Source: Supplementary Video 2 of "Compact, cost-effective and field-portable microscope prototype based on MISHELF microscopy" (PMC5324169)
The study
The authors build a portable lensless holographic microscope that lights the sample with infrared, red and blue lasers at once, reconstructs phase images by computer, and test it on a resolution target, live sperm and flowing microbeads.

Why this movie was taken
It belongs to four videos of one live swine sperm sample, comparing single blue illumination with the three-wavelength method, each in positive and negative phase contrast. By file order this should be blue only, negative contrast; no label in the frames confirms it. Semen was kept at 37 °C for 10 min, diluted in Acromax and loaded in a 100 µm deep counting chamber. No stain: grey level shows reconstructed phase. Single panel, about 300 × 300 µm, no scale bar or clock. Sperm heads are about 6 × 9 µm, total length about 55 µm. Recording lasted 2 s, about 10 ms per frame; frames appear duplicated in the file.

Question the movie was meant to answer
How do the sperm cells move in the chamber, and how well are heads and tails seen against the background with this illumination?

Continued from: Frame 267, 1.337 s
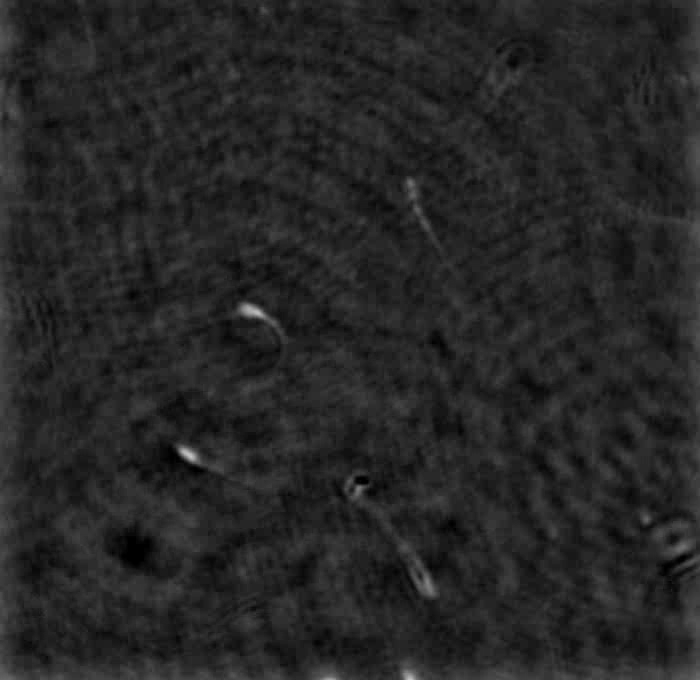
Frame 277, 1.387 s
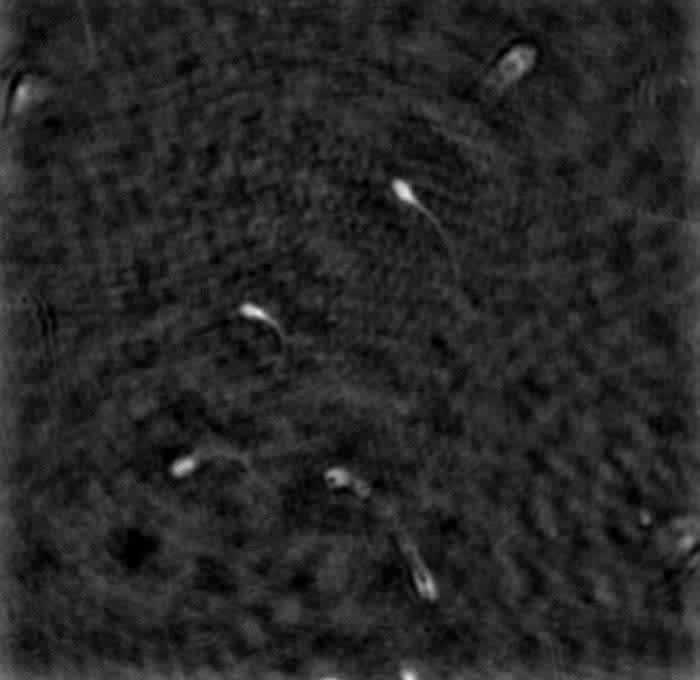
The two in-focus swimmers turn their heads widely while keeping up their pace, gaining about 2.5 and 4 µm in 50 ms. The right cell's head comes back from its faint edge-on phase in order: a bright sliver at 1.347–1.362 s, then broad by 1.372 s, as expected of a flat head rolling face-on. It then swings about 30° by 1.387 s as its flagellum bends into one long arc. The lower cell's head returns to its starting tilt after about 35 ms, then sweeps about 65° within 15 ms as its proximal tail bows, supporting a beat of roughly 30 Hz.

The anchored cell's head refills from 1.372 s while shifting about 9 µm away from the fixed part, as if swinging on its attachment.

The blurred top sperm also refills, and so does the blurred head at the left edge, which has been creeping along that edge since early in the recording. These out-of-focus cells brighten together with the sharp ones, so a shared reconstruction effect may contribute, although the hooked cell's head is unchanged.

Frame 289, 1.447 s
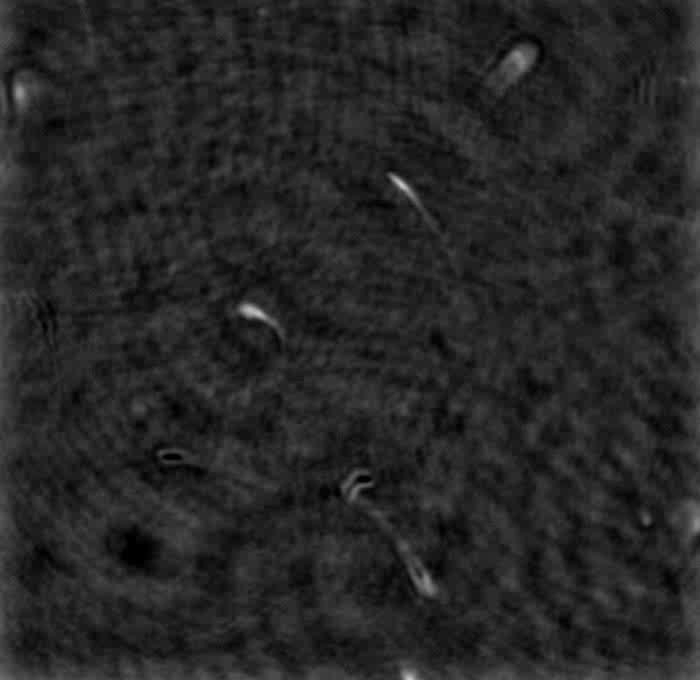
The two free swimmers enter another dim phase while moving on, the right by about 3 µm and the lower by about 5–7 µm. The lower cell's head alternates between two tilts roughly 50° apart, returning to its starting tilt by 1.417 s, which again supports a beat near 30 Hz. It then elongates, darkens at 1.437 s and becomes a dark-cored outline, about 110–125 ms after its last reversal. The right cell's head narrows over the same 20–30 ms but stays bright, so only one head reverses, perhaps because its tilt or depth differs.

The anchored cell behind the lower swimmer gives back its advance: its head hollows from 1.407 s and sweeps about 9 µm back, ending bent with a dark slit. A thin strand joins it to the fixed bulb below. The strand is thickest and densest beside the bulb and thins away from it, as a midpiece and flagellum do behind a head, so it probably belongs to a stationary sperm whose head is the bulb. The swinging end may then be another sperm caught at its tail, or the moving tip of that same flagellum.

The hooked cell's head holds steady and the top sperm fills in as the swimmers dim, weakening a shared artefact.

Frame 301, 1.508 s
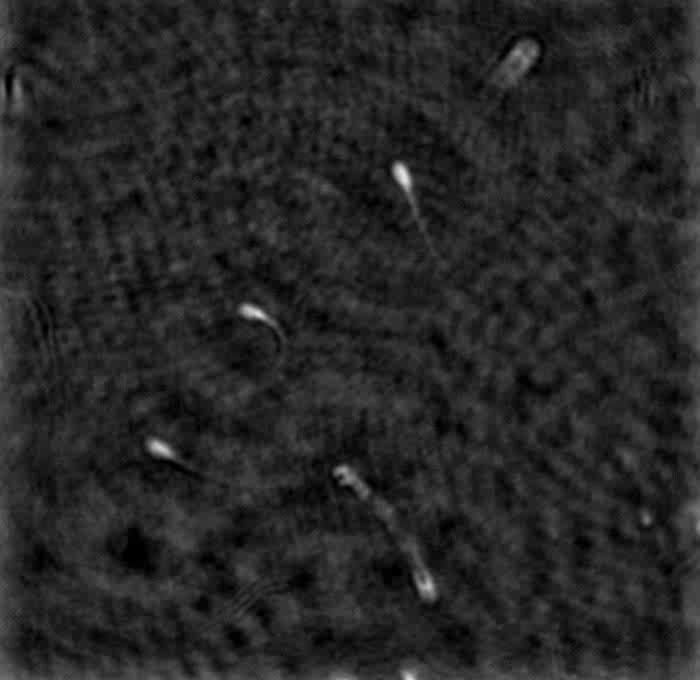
Both free swimmers roll out of their dim phase while gaining about 3–4 µm (right) and 5 µm (lower). The right cell's head is a sliver until 1.457 s, about 120 ms after the last one, then broadens over 30 ms and turns about 25°, as a flat head coming face-on should. The lower cell's head flips from dark-cored to bright within 10 ms, almost in place, fitting phase wrapping. It then alternates between two tilts on successive frames, close to the sampling limit, so my 30 Hz beat is only a rough figure and may be an underestimate.

The held sperm stays bent with a dark slit until 1.477 s, then whips into line with the strand by 1.497 s. Such a fast sweep implies active flagellar bending while the bulb behind stays fixed. Straightened, the pair spans nearly 70 µm at the nominal scale. That does not prove two cells, because the hooked sperm's own visible length, followed round its curve, is already some 60 µm or more at this scale.

The hooked cell's head remains fixed, though more of its curved tail becomes visible.

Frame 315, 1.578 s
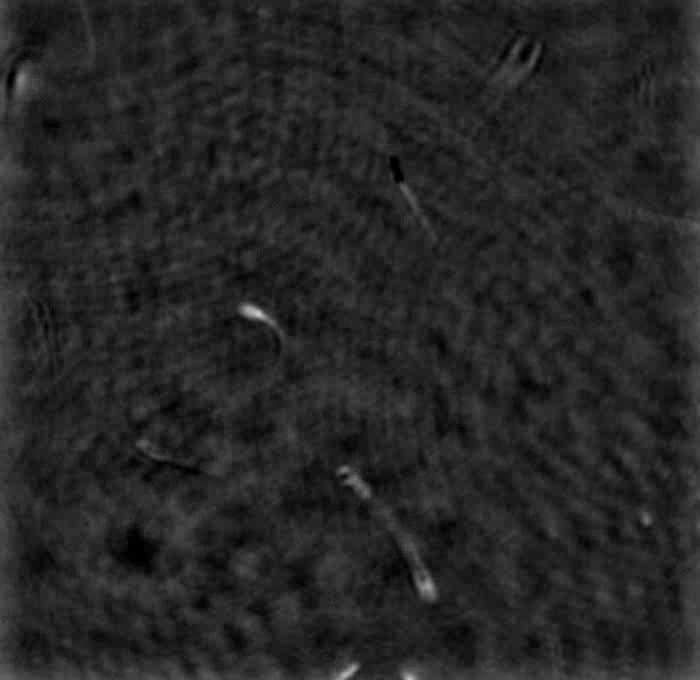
Both free swimmers roll into another dim phase, right on their established rhythm. The right cell gains only about 3–4 µm; its head is still full at 1.558 s, thins to a sliver by 1.568 s, then reverses to a dark silhouette within 10 ms, roughly 120–130 ms after its last sliver. This thin-then-reverse order fits a flat head turning edge-on. The lower cell first swings its head about 30° and back by 1.543 s, then collapses to an outline, darkens at 1.568 s and remains a faint sliver ahead of its curved tail.

The held sperm bends out of line with a dark slit by 1.533–1.543 s and straightens again by 1.578 s while the bulb behind stays fixed, so its flagellum is probably still beating against the attachment.

The blurred top sperm now hollows with the swimmers, so its opposite timing last cycle was not lasting evidence against a shared artefact; the hooked cell's steady head still is. At the lower edge, a bright body repeatedly changes tilt and lengthens, making a moving sperm head more likely.

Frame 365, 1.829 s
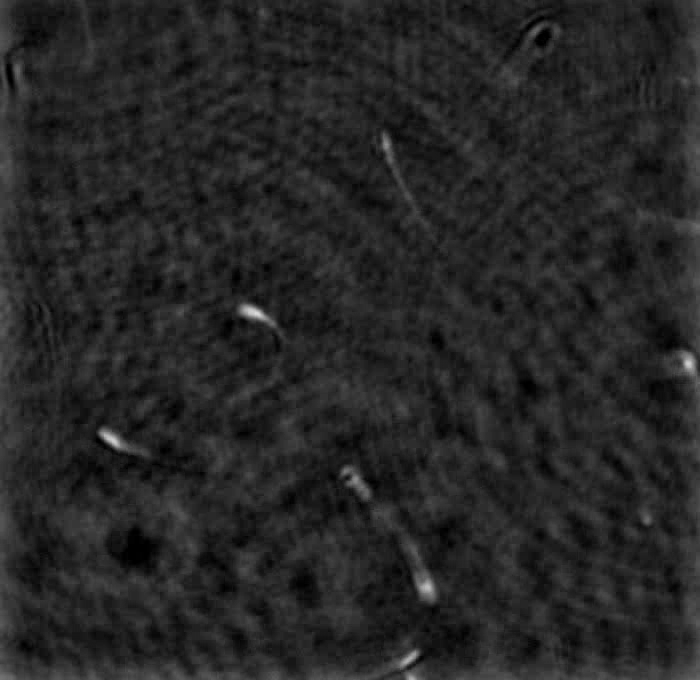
The free swimmers keep converting their beats into steady progress while rolling at nearly the same rate. The right cell advances about 12 µm (roughly 50 µm/s), and its head darkens near 1.704 s and thins at 1.829 s, each about 125 ms after the last fade: two more turns of a regular cycle. The lower cell gains about 16 µm (65 µm/s). Its head fades beside its neighbour's near 1.70 s and goes dark at 1.809–1.819 s, recovering just as the right one thins, so the two stay within about 20 ms of each other. Matching roll rates could explain this. The right head also fades alternately at the two ends of its side-to-side tilt, as a cell turning over would, and the hooked cell's head stays constant, both of which favour rolling over a shared artefact.

The held sperm's head swings out of line and back three times, with a dark core when bent, while the bulb stays fixed. This suggests persistent beating against the attachment.

The lower-edge body is now confirmed as a sperm: its head travels more than 20 µm with a curved tail behind, toward a stationary bright spot. Another body, probably an out-of-focus head, enters from the right edge at about 1.65 s.

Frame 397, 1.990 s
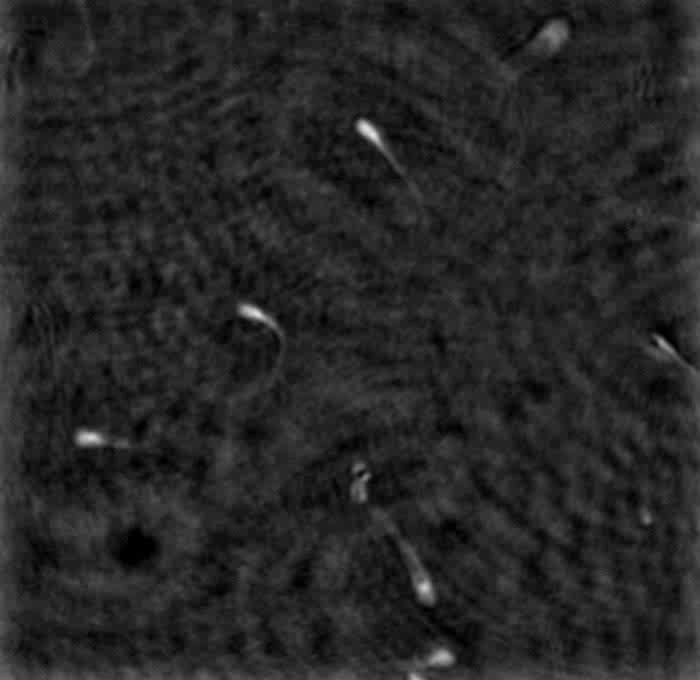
The free swimmers keep their beat-and-roll motion to the end of the recording. The right cell gains about 8 µm (roughly 50 µm/s) and the lower about 9–10 µm (roughly 60 µm/s). The right head returns from its sliver by 1.884 s, narrows at 1.935–1.965 s, then broadens, continuing its 120–125 ms cycle. The lower head hollows at 1.935 s and refills by 1.965 s, so the two rolls overlap again without matching exactly.

The body at the right edge is now confirmed as a sperm: it advances about 14 µm head-first, trailing a flagellum, while its head dims, brightens and narrows. The lower-edge sperm's head moves some 13 µm past the stationary spot, so it was not stopping there.

The held sperm's head swings out of line at 1.884–1.935 s and back while the bulb stays put, so its flagellum is probably still working against restraint. The hooked cell's head remains fixed, with more of its thin tail visible. Heads are therefore traceable throughout, but distal tails only intermittently.

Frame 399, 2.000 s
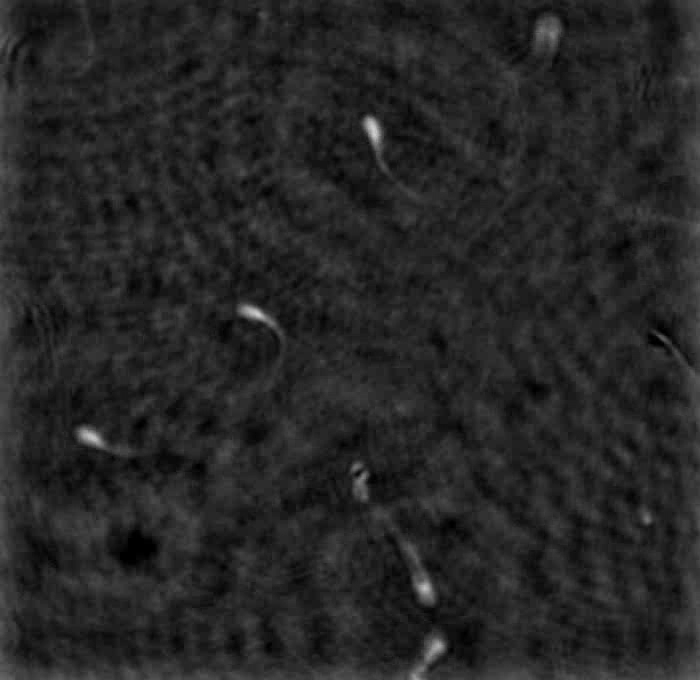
In this last 10 ms the sperm show the recoil of swimming: heads swing widely, while at their usual speeds the cells would advance only about half a micrometre. The right swimmer's head turns about 25–30° as its straight proximal tail takes on a bend just behind the neck. The lower swimmer, now far to the left of the held cell, does the same: its head tilts about 30° as its tail curves. The lower-edge sperm also swings about 25–35°, and the blurred top cell's head turns and hollows. Such large turns within one frame fit a beat near 30 Hz, where 10 ms is about a third of a cycle.

The sperm at the right edge barely advances while its head thins beside a dark patch, probably edge-on again. The hooked cell's head and neck remain fixed, and the held cell stays bent with its dark slit.

The lower-edge cell's swing brings its rear into line with the stationary spot. Its head is already well beyond that spot, so this is probably overlap as it passes; one frame cannot rule out contact.

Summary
Boar sperm swim by bending a flagellum. From other work, ATP-powered dynein slides its microtubule doublets to make travelling bends that push the head forward and make it recoil sideways. Here the right swimmer covers about 95 µm in 2 s (roughly 50 µm/s). The lower one, present from the start, covers about 130 µm (roughly 65 µm/s), crossing a stationary body between about 0.2 and 0.5 s. Their heads swing at very roughly 30–40 Hz, and thin, hollow or darken about every 110–150 ms (8 Hz on average), probably as flat heads roll through edge-on.

The left swimmer reaches the edge by about 0.43 s and its head is gone by about 0.65 s, while others enter at the lower and right edges. Blurred cells progress on different headings, including one creeping along the left edge throughout. Different headings past fixed cells rule out simple drift. The hooked cell stays put, and another body swings against some restraint without escaping.

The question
The movie answers the question partly. Motion is clear: free sperm advance head-first at roughly 30–65 µm/s with side-to-side head swings (0.000, 0.623, 1.055, 1.447 and 2.000 s), while the hooked and held cells do not progress. Three-dimensional motion is only inferred, because depth is not measured.

In-focus heads stand out well at 0.623 and 2.000 s, but the right head is a dark silhouette at 1.055 s and the lower head an outline at 1.447 s. Proximal tails are often visible; distal tails mostly fade into the mottled background. Cells at other depths are fringed and hollow. The companion videos show the same cells at the same instants: one is this movie with grey levels inverted, and the other pair has a less mottled background, on which the hooked cell's tail can be followed further. This supports the blue-only, negative-contrast reading from file order, though no label confirms it.

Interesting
1. The right swimmer's head fades about every 125 ms, alternately at the two ends of a slower, 4 Hz side-to-side tilt. That is what a flat head, edge-on twice per turn, should do if the cell rolls at about 4 Hz, well below its beat; in bull sperm swimming away from surfaces, rotation of the body likewise makes the visible head area vary repeatedly (PMC4667638). Its head path oscillates near 31 and 39 Hz, as a beat near 35 Hz would if seen on a cell rolling at 4 Hz, though 100 frames per second could hide a faster beat. The lower swimmer fades at almost the same rate and moment; I cannot say whether that is chance. The fading also appears in the companion three-wavelength videos but the deep dark silhouettes almost vanish there, so the fading probably reflects the cell and the reversal mainly the single-wavelength reconstruction. Refocusing the raw holograms through depth would test this.

2. The hooked cell keeps a fixed bend, and its tail shows no detectable beat where the free swimmers' tails clearly do; the whole cell only shifts about 2 µm in 2 s. It is probably immotile, but dead, damaged and stuck cells would look alike, and a weak beat in the faint tail tip could be missed. Viability staining and gentle flow would separate these.

3. The held cell's end swings repeatedly, up to about 10 µm, while the bulb stays fixed. The joining strand thickens toward the bulb like a midpiece behind a head, and the whole spans nearly 70 µm, close to the hooked sperm's own visible length at this scale. This could be a live sperm caught on another's tail, or one sperm stuck by its head with a moving tail end. In mouse sperm, loose tethering to surfaces or to other cells is known (PMC4354980). I am confident of the swinging, not of how many cells there are. Through-focus reconstruction, longer recording and membrane dye would settle it.

